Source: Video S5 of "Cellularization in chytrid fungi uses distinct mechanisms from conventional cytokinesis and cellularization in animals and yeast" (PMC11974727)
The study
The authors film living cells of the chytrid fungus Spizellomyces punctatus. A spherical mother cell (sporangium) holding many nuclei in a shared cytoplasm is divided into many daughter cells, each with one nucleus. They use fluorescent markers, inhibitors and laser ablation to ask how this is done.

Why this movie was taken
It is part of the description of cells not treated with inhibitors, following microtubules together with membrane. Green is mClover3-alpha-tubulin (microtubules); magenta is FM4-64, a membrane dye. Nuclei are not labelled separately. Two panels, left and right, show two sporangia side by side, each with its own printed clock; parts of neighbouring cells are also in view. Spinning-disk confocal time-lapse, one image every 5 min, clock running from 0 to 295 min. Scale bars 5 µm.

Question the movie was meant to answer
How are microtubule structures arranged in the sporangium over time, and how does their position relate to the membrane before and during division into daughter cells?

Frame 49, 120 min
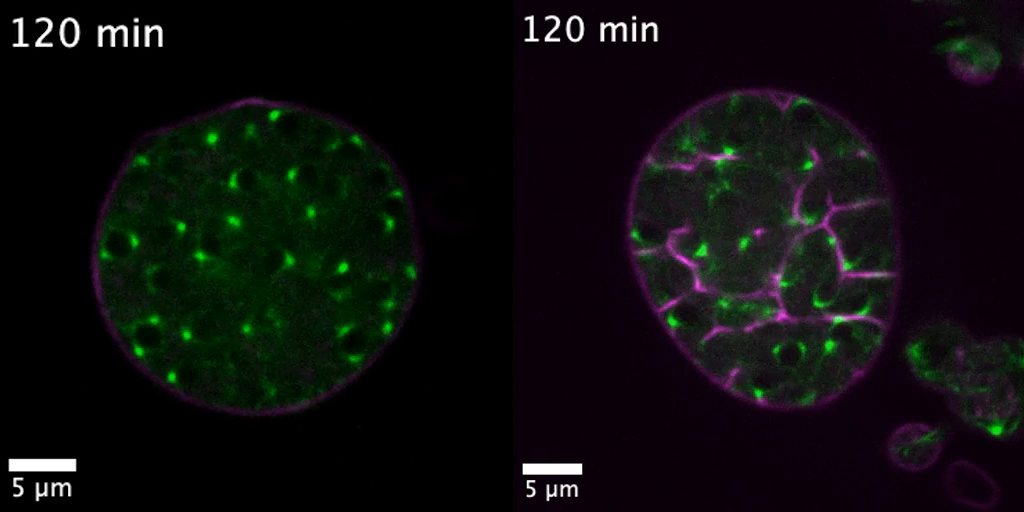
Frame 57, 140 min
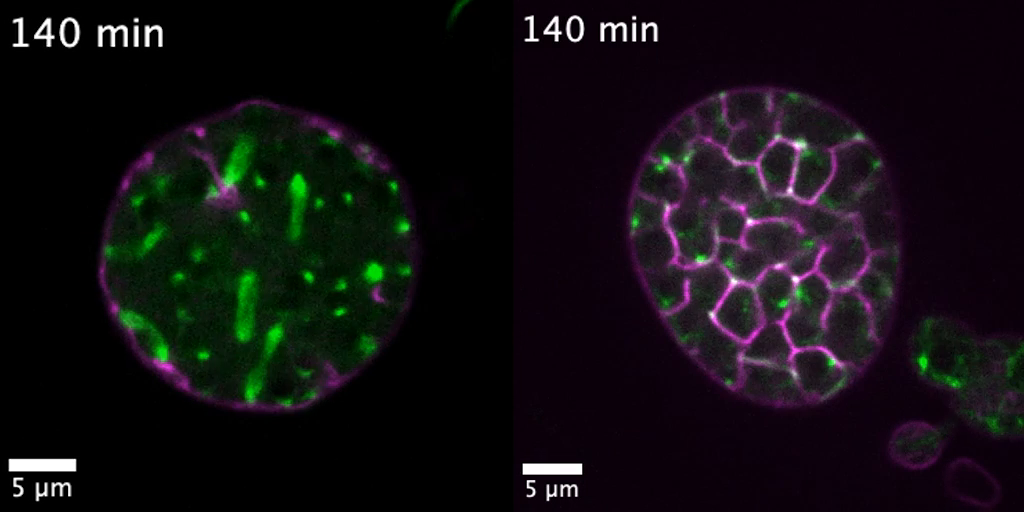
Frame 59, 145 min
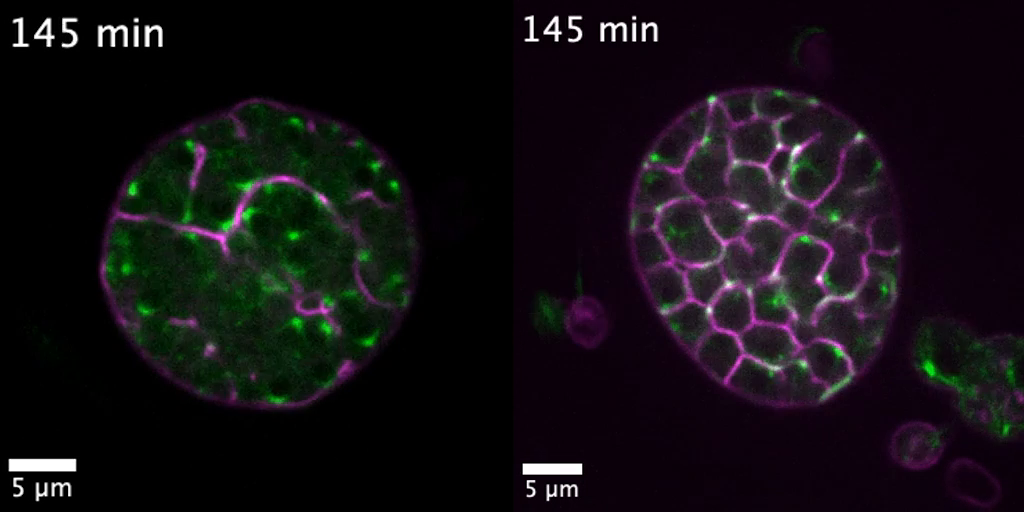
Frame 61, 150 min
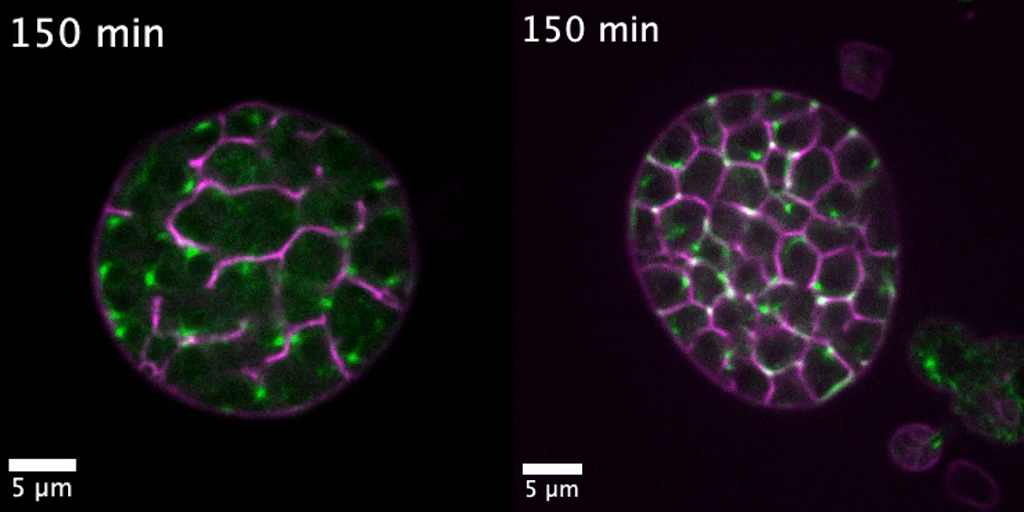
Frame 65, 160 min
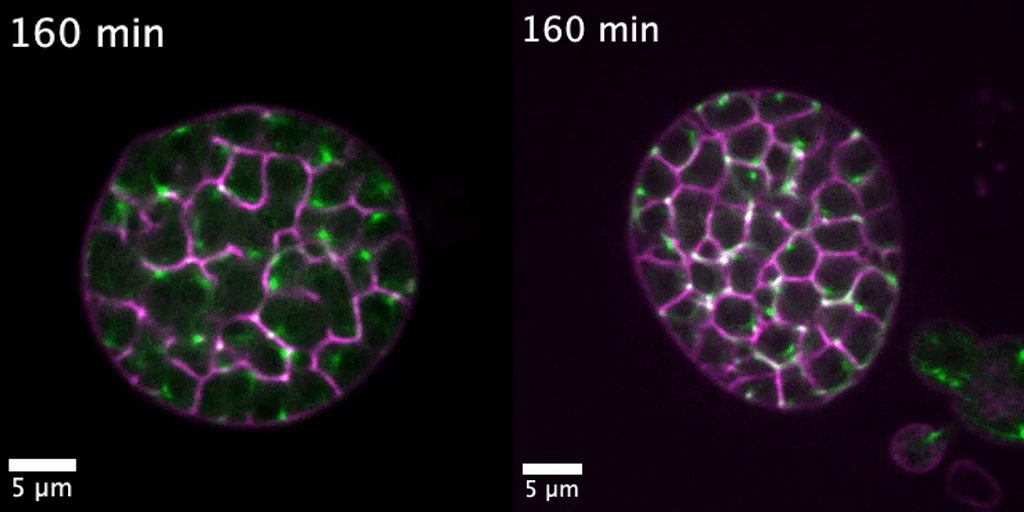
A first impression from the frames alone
A last, partly synchronous mitosis with long, near-parallel rods runs after cortical membrane has already begun to accumulate. Seen: cortical FM4-64 patches appear from 125 min. At 140 min several thick, even-width tubulin rods, mostly pointing the same way, coexist with round nuclei carrying single foci. One FM4-64 strand ends beside a rod. All rods are gone by 145 min, when long membrane sheets are present. The spindles at 5 min were shorter, fusiform and variously oriented. Inference: the cell commits to cleavage before all nuclei finish dividing. The last division may be a distinct type, with elongated, aligned spindles and loss of synchrony, perhaps as a wave caught partway. Shared alignment could reflect crowding, flow or a cytoplasm-wide axis. The rods may instead simply be late spindles caught by chance.

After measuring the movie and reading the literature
Only some nuclei divide before the cell splits
In some chytrid mother cells, whose nuclei normally divide all together, the last division before splitting into daughters appears to be taken by only some of the nuclei while others sit it out, and it can still be running when the new dividing membrane is already forming.

A chytrid sporangium multiplies nuclei in a shared cytoplasm, by divisions reported as highly synchronous, then builds membrane around each nucleus. Does a last, less orderly division overlap the membrane building?

What could not be settled comes first. No 3D count or DNA measure exists, automatic tracking of nuclei failed, and the strongest evidence is one sporangium in one optical plane.

The observation holds. In the left tubulin cell, FM4-64 patches rise from 120-125 min. At 140 min six or seven thick spindles lie among many interphase-type foci, one with a membrane strand at its end; they are gone at 145 min. Images are stored in pairs, so this is one time point. The first reader missed a full mitosis at 85 min.

Two parts of the reading fail. The rods are slightly longer than earlier spindles (5.3-6.1 against at most 5.2 um), but one is waisted as in late anaphase, so stage explains length. Alignment is weak (n=6, p=0.07) and inconsistent in the H2B cells.

The useful part is lost participation. In the left H2B sporangium all in-focus nuclei join two earlier rounds. In the last, about half condense and split while ten or so stay round. Before it, nuclei fall into two size groups, near 1.5 and 2.9 um2; before the previous round there was one. Large nuclei hold 1.8-2.3 times the in-plane H2B signal of small ones, little more than their area ratio, so this suits G2 against G1 without proving it. No other mitotic wave occurs in any frame from 311 to 405 or 411 to 460.

Over five sporangia: one clear case, two compatible single time points (left tubulin cell; Figure S2B cell 3 before nocodazole), one unclear (right H2B: mixed phases, one broad size distribution) and one without it (right tubulin). Order relative to membrane varies.

I conclude that in some sporangia the last division is probably partial. Why the others stop, and any link to membrane entry, is untested. A wave caught partway could explain the two single time points, since mitosis lasts about as long as their sampling.

The paper prints the spindle attached to a furrow in this very cell (Figure 3A) and, without comment that I found, a second example in Figure S2B. The earlier study of the species reports late shortening of cycles, which is therefore known. What remains new is that some nuclei appear to skip the last round; its unviewed count curves could already contain this.

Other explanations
1. Ordinary division caught as a wave partway. For: mitosis lasts about 5 min, equal to the tubulin sampling, so the left tubulin cell and Figure S2B cannot exclude it; the right H2B cell shows mixed phases for several frames. Against: in the left H2B cell the round nuclei are passed over by the whole round and no second wave follows. About 0.2 overall; it may be the full answer for the right H2B cell.
2. Distinct elongated, aligned spindle type. For: 5.3-6.1 um against at most 5.2 um; R=0.82 at frame 409 in the left H2B cell. Against: waisted rod, as in late anaphase; p=0.07 with n=6; sister plates counted twice at 409, 0.31 at 407, at most 0.37 in the right cell. About 0.07.
3. Rods are cilia or bundles. Against: thick, gone in 5 min, and the paper calls one a spindle. About 0.02.
4. Light stress desynchronises nuclei. For: the paper says fast imaging harms cells. Against: both left cells complete the honeycomb; Figure S2B cell 3 shows it at the first printed time. About 0.1.
5. The small nuclei divided singly earlier. Against: no mitotic wave in any frame; single divisions below the threshold of three are not excluded. About 0.05.

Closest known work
Nearest: PMC7213984 (passages opened), same species, H2B-tdTomato. Same: mitosis about 5 min; cycles about 150 min before shortening in late development, so the shortened interval is not new. Differs: it calls the waves highly synchronous, complete within 1 min, five to eight cycles, 32-256 zoospores; no partial last round in the passages read. Its count curves (Figure 3A) were not viewed and might show it.
PMC11974727 (source, opened): spindle attached to a furrow, so that is not new either.
PMC12659703 (passages opened): chytrid Rhizoclosmatium; mitosis, then ciliogenesis and cellularization as successive phases.
PMC13710129 (passages opened): Sphaeroforma; synchronous nuclei, postmitotic cellularization.
PMC6013282, PMC12247967: search abstracts only.
Left as new: some nuclei skip the last round, with two nuclear sizes beforehand.

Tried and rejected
Special elongated spindle class: rejected, late anaphase suffices. Shared axis: not established. Fixed order of membrane and last mitosis: rejected; membrane leads by 15-20 min in the left tubulin cell, starts during mitosis in the left H2B cell, follows in the right H2B cell. Nuclear size in the right H2B cell: one broad distribution, against two groups there; its earlier round was over-segmented (CV 0.35-0.45) and not used. Elongation detector in the right H2B cell fires in many interphase frames, so it is uninformative there. Automatic tracking failed in both cells. One script gave no output and was rerun lighter. SAS6 movie: foci cannot be staged.

